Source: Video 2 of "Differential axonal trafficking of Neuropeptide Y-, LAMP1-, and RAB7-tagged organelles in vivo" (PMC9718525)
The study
The authors use dual-colour two-photon microscopy through a chronic cranial window in isoflurane-anaesthetised adult wild-type mice to film fluorescently tagged organelles in thalamocortical axons in layer 1 of the cortex, and measure how they travel.

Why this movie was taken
It is part of the comparison of two organelle markers in the same axon. AAVs injected into the thalamus co-express NPY-Venus (green), a marker of dense core vesicles, and mScarlet-RAB7 (magenta), an endo-lysosomal marker. Single merged panel. Two white lines run along the strip; they probably outline the axon stretch, but the paper does not say so. Signal from other axons, released fluorophore and autofluorescent background can also appear. The printed clock runs from 0 to 174 s. The exact frame interval is uncertain: the methods give about 1 frame per second, and the file contains repeated frames. Scale bar 10 µm.

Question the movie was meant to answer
How do NPY-tagged and RAB7-tagged organelles move along the same axon, in direction, speed and pausing, and do the two markers travel together?

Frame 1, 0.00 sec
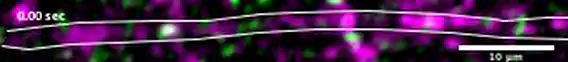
The outlined strip is probably a roughly 60 µm stretch of one thalamocortical axon, whose cell body lies millimetres away in the thalamus. Distant boutons depend on transport along microtubules, which in axons generally point plus-ends outward: kinesins such as KIF1A carry dense core vesicles from the Golgi toward the terminals, and dynein carries cargo back. NPY-Venus fills the lumen of these neuropeptide vesicles. mScarlet-RAB7 marks late endosomes and lysosomes, which recruit dynein through RAB7 effectors and often return cargo to the soma for degradation, though they can move both ways.

At time zero the axon already holds both populations, unevenly spread. One compact, bright NPY punctum overlaps RAB7 signal, and another mixed spot lies near mid-stretch. These could be vesicles entering the degradative pathway, or separate organelles closer together than two-photon resolution can separate. RAB7 also forms larger accumulations, including a diffuse patch several micrometres long, perhaps clustered organelles in a varicosity or cytosolic RAB7. Similar signal outside the outline means some spots may belong to neighbouring axons or background.

A single frame cannot distinguish moving from parked organelles, nor show which end faces the soma. The following frames will test whether overlapping markers actually travel together.

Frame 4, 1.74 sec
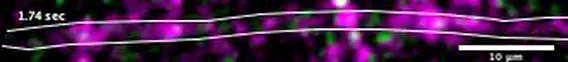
The two markers stop coinciding at the brightest overlap, which favours a dense core vesicle passing a separate RAB7 organelle over one shared compartment. The compact NPY punctum leaves its place within the first 0.87 s, when an NPY spot appears about 3.5 µm further along toward mid-stretch, while RAB7 signal remains near the original site and is bright there at 1.74 s. If both spots are the same vesicle, it moved at roughly 4 µm/s, at the fast end for kinesin- or dynein-driven vesicles. I cannot confirm that link: the spot has no clear successor at 1.74 s, and NPY puncta elsewhere also flicker between frames, so focus shifts or noise remain possible.

The mid-stretch RAB7 spot and the larger accumulation beyond it hold position, as expected of organelles parked or tethered, perhaps in varicosities. The diffuse RAB7 patch looks more compact, but that change is within the frame-to-frame flicker.

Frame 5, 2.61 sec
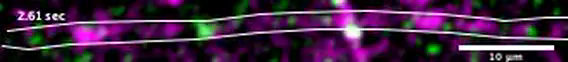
A dense core vesicle is probably pausing about 3 µm from the bright RAB7 site, on the mid-stretch side. An NPY punctum with little RAB7 signal is clear there now, close to where one appeared at 0.87 s. This weakens my 4 µm/s estimate: a parked vesicle drifting in and out of focus, or two vesicles arriving separately, would fit as well as one fast run. The neighbouring RAB7 organelle dims but keeps its position, so fading here is not evidence of departure.

At mid-stretch, both markers are now strong in one compact spot where NPY signal was weaker at 1.74 s. Vesicles may be accumulating beside an endo-lysosome or sharing a compartment with it, but no joint movement is visible. The spot sits on the edge of the outline, within a band of signal crossing the axon, so it could belong to another neurite. The other large RAB7 accumulations stay put, consistent with tethered organelles.

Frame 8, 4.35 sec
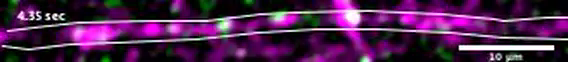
Two dense core vesicles are probably travelling toward mid-stretch, so the NPY punctum I took as paused looks more like a brief stop. It stays near its site until 3.48 s, then a similar punctum lies about 2 µm further along at 4.35 s. A second NPY punctum, first clear at 3.48 s, lies about 3 µm further the same way 0.87 s later. If these links hold, speeds are roughly 2-3.5 µm/s, plausible for a fast, probably kinesin-driven run, though without knowing the soma end I cannot exclude dynein. Both now touch or overlap RAB7 signal, but had little before, suggesting passage beside endo-lysosomes rather than shared transport.

The double-labelled mid-stretch spot shifts about 1.5 µm across the outline, along the crossing RAB7 band, while the large RAB7 accumulation stays near its site. This could be joint movement, but probably in another neurite; replacement by a neighbouring organelle also fits.

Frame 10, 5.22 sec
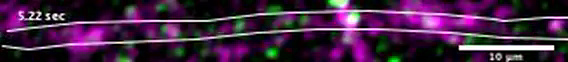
The two presumed travelling dense core vesicles probably keep moving toward mid-stretch, although both are now dim. Weak NPY spots lie about 1.7 and 2.6 µm beyond their positions at 4.35 s, close to the steps expected from runs at roughly 2 and 3 µm/s. Each is faint enough that identity is inferred from position alone. RAB7 signal between the puncta and the end farther from mid-stretch also drops, and the large accumulation there dims without leaving its site. Both markers fading together along this stretch suggests a small focus or brain-motion change more than a coordinated departure.

The double-labelled mid-stretch spot stays where it was at 4.35 s, so its earlier shift does not continue as a run. This fits a stationary endo-lysosome with dense core vesicle cargo inside or beside it. A bright NPY punctum now lies about 2 µm away, just outside the outline, perhaps in the crossing neurite. Beyond mid-stretch, RAB7 organelles largely keep their places while varying in brightness, as parked organelles would.

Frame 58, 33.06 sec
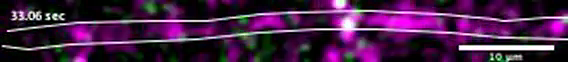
Dense core vesicles and a RAB7 organelle are both travelling along this axon, in the same direction but separately. One NPY vesicle covers about 20 µm from 6.09 to 12.18 s at roughly 3.2 µm/s, passing the double-labelled mid-stretch spot and the large RAB7 accumulation beyond it. A second covers about 18 µm from 10.44 to 20.01 s at 1.9 µm/s, slowing for nearly 2 s within that accumulation before running toward the far end of the stretch. RAB7 there stays behind, so these are passages, not shared transport.

The RAB7 organelle leaves the edge of the accumulation farthest from mid-stretch, on the side the vesicles came from, at about 12 s. It covers roughly 16 µm by 33.06 s, averaging 0.8 µm/s: it passes the next RAB7 site near 20 s, creeps from 23 to 28 s, then speeds up to about 1.2 µm/s with a brief stall near 31 s. No NPY punctum keeps pace with it. RAB7 can link organelles to dynein through RILP or to kinesin through FYCO1 [PMC9452499], so the marker alone does not reveal the soma end.

The double-labelled spot and the main RAB7 accumulations persist, as parked organelles would.

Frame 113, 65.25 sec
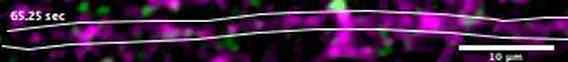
RAB7 organelles travel both ways along this axon, while the mid-stretch NPY cargo separates from its RAB7 partner. The RAB7 organelle on its way to mid-stretch reaches it at about 39 s, at roughly 1.1 µm/s. Another enters from the opposite end at 34 s and approaches at about 2.5 µm/s, reaching mid-stretch near 42 s. From 44 s one RAB7 organelle leaves on the first one's side at about 1.5 µm/s, reaching the next parked RAB7 site by about 54 s. Most simply, the second organelle passed through, but the first could have reversed while the second stopped. Opposite directions imply both kinesin and dynein at work. A weaker RAB7 run heads toward mid-stretch from about 50 s at 1 µm/s.

The bright NPY signal at mid-stretch fades from about 39 s although RAB7 stays, which favours separate compartments. An NPY punctum appears just across the outline at 40.89 s and shifts irregularly about 3 µm along the crossing process by 53 s, so the vesicle probably left that way. Its departure coincides with the RAB7 arrival, but nothing shows that one caused the other. NPY returns there intermittently until about 61 s. The largest RAB7 accumulations persist.

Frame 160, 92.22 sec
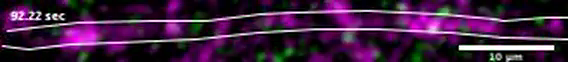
Long-distance traffic is sparse: no sustained NPY run along the axon stands out, and the last RAB7 traveller settles. RAB7 signal is strongest about 5-6 µm short of mid-stretch from about 67 to 77 s, where that organelle's path ends, then weakens. Late endosomes or lysosomes probably stop there for about 10 s or join one already parked. The accumulations on both sides of mid-stretch still occupy their sites, although their brightness fluctuates.

The crossing neurite does move NPY cargo. The NPY punctum long parked just outside the outline fades from that site and appears progressively inside it from 77 to 82 s, shifting about 1.5 µm along the RAB7 band, with signal still present at 86.13 s. This slow shift across the outlined axon supports a separate process there. NPY beyond the opposite edge recurs from 88.74 to 92.22 s and could be the same vesicle further along, but another bright punctum was already on that side at 81 s.

A shorter candidate run, about 2.4 µm beyond mid-stretch from 87.87 to 89.61 s, starts outside the outline and lacks a clear successor, so it may be separate flickering vesicles.

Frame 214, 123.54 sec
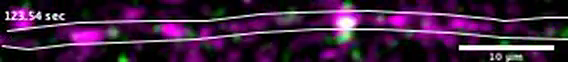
A dense core vesicle has travelled almost half the outlined stretch and now reaches the parked RAB7 organelle at mid-stretch, in the clearest NPY run so far. A bright, compact NPY punctum can be followed from about 105 s, near the far RAB7 accumulation, over 28 µm at an average of 1.5 µm/s. It stalls for nearly 2 s beside the next RAB7 site around 110-111 s, runs on, and creeps only about 0.4 µm from 118.32 to 120.06 s before moving up to overlap RAB7 at 123.54 s. This stop-and-go suits a motor-driven vesicle halting on its track, probably kinesin-driven if mid-stretch lies toward the terminals.

A fainter RAB7 organelle moves the opposite way from about 98 to 112 s, at roughly 1.3 µm/s, toward the far accumulation. It and the NPY vesicle pass each other near 108 s without either turning back, so opposing traffic shares this axon.

RAB7 stays at the crossing throughout, so the final overlap arises by encounter, not shared transport. The punctum looks paler at times, but RAB7 signal on it is little more than on unrelated NPY puncta. Fusion, docking and passage at another depth remain open.

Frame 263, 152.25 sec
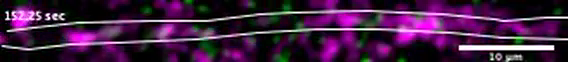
The dense core vesicle that met RAB7 at mid-stretch moved straight on, so that overlap was a passing encounter, not fusion or capture. Its NPY punctum is already beyond the crossing at 124.41 and 125.28 s, slows to about 1 µm/s before the large RAB7 accumulation, crosses it from about 128 to 131 s without stopping, and reaches the end of the stretch by 138 s. From mid-stretch it averages about 1.7 µm/s, while RAB7 remains at both sites.

A second vesicle follows in the same direction. Clear from 125.28 s, it covers about 43 µm by 147.03 s at 2.0 µm/s, overlapping RAB7 at mid-stretch at 134.85 s and leaving it in the next frame. Two vesicles keeping one direction past several parked RAB7 organelles suggest sustained use of one motor type, kinesin if they are heading for the terminals, and show that these sites need not block or trap dense core vesicles.

A later NPY punctum meets the accumulation farthest from mid-stretch: at its outer edge at 149.64 s, overlapping it about 1 µm further on at 150.51 s, and gone at 151.38 s while RAB7 remains. A pale spot further along at 152.25 s could be the same vesicle, but that link is unproven.

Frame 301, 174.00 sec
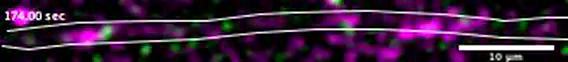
Another dense core vesicle is travelling toward mid-stretch, repeating the direction of the earlier NPY runs. From 166.17 to 169.65 s its punctum advances about 6 µm at 1.7 µm/s, with little RAB7 signal moving with it. A spot at mid-stretch at 171.39 s fits its expected arrival, but it is not clear at 170.52 s and other NPY signal appears at the crossing then, so the last link is uncertain.

Near the RAB7 accumulation farthest from mid-stretch, on the side the vesicles come from, NPY puncta appear progressively further along from 171.39 to 174.00 s while RAB7 holds its site. If they are one vesicle it moves at about 3.6 µm/s, comparable with the fastest early run, but four frames among other puncta leave the linking tentative.

At the crossing, NPY sits outside the outline at 170.52 s, enters as a streak at 171.39 s and extends across it at 172.26 s. A vesicle in the crossing neurite could do this, as could the one arriving along the axon.

Another NPY punctum beyond the large RAB7 accumulation stays put for about 2 s, then vanishes. Long-lasting RAB7 sites with NPY vesicles passing them favour mostly independent transport; no convincing joint run was seen.

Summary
Thalamocortical axons rely on microtubule motors to deliver neuropeptide-filled dense core vesicles (NPY) and to move late endosomes and lysosomes (RAB7). Here NPY vesicles made long runs in one direction. One moved at about 3.3 µm/s from 3 to 12 s, and another at 1.9 µm/s until 20 s. After a long gap, one vesicle covered almost the whole stretch from 105 to 138 s, a second followed it until 147 s, and another approached mid-stretch from 166 s. They slowed at times but passed parked RAB7 organelles. RAB7 moved less often and both ways: one organelle left a parked accumulation at about 12 s and reached mid-stretch at 39 s, while others travelled in the opposite direction at 34-54 s and about 98-112 s. The largest RAB7 accumulations kept their sites throughout. The mid-stretch double-labelled spot came apart from about 39 s: NPY faded and probably left along the crossing neurite, while RAB7 stayed.

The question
Largely answered for this stretch. All five well-supported NPY runs went the same way, averaging about 1.6-3.3 µm/s with brief slowing or stalls of up to about 2 s; no reverse NPY run stood out from chance. RAB7 travelled that way at about 0.8-1.1 µm/s and the opposite way at about 1.3-2.5 µm/s, stopping longer, and most RAB7 signal stayed parked. I saw no convincing joint run. NPY did not follow RAB7 travellers, and RAB7 signal on the later NPY vesicles was little above that on unrelated NPY puncta; the early ones crossed crowded RAB7 sites, so some sharing there cannot be excluded. Anterograde and retrograde cannot be assigned because the soma end is unknown. Faint tracks and the 0.87 s clock steps leave some links tentative.

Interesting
1. NPY runs go one way while RAB7 goes both. This could mean anterograde NPY delivery, or chance with five runs; in fly motor axons such vesicles travel both ways with similar flux [PMC12772503]. The directions seen are fairly certain, the polarity is not. Tracing the axon toward its soma and filming more vesicles would test it.

2. The NPY cargo leaves the mid-stretch pair at nearly the moment a RAB7 traveller arrives there. The arrival could have disturbed a docked vesicle, or the timing could be coincidence, since the pair probably lies in the crossing neurite. I am fairly sure the markers separate, unsure of the route and with low confidence in any causal link. A volumetric stack with an axon-fill marker would show whether the processes touch.

3. RAB7 sites persist for nearly three minutes, yet one releases a traveller. They could be clustered endo-lysosomes in varicosities that exchange members, or cytosolic RAB7 filling swellings. RAB7 in the crossing neurite dims by about 40%, but the whole strip dims by about 30%, so bleaching or focus probably explains much of that. Photobleaching one site, with a presynaptic marker, would separate exchange from storage.

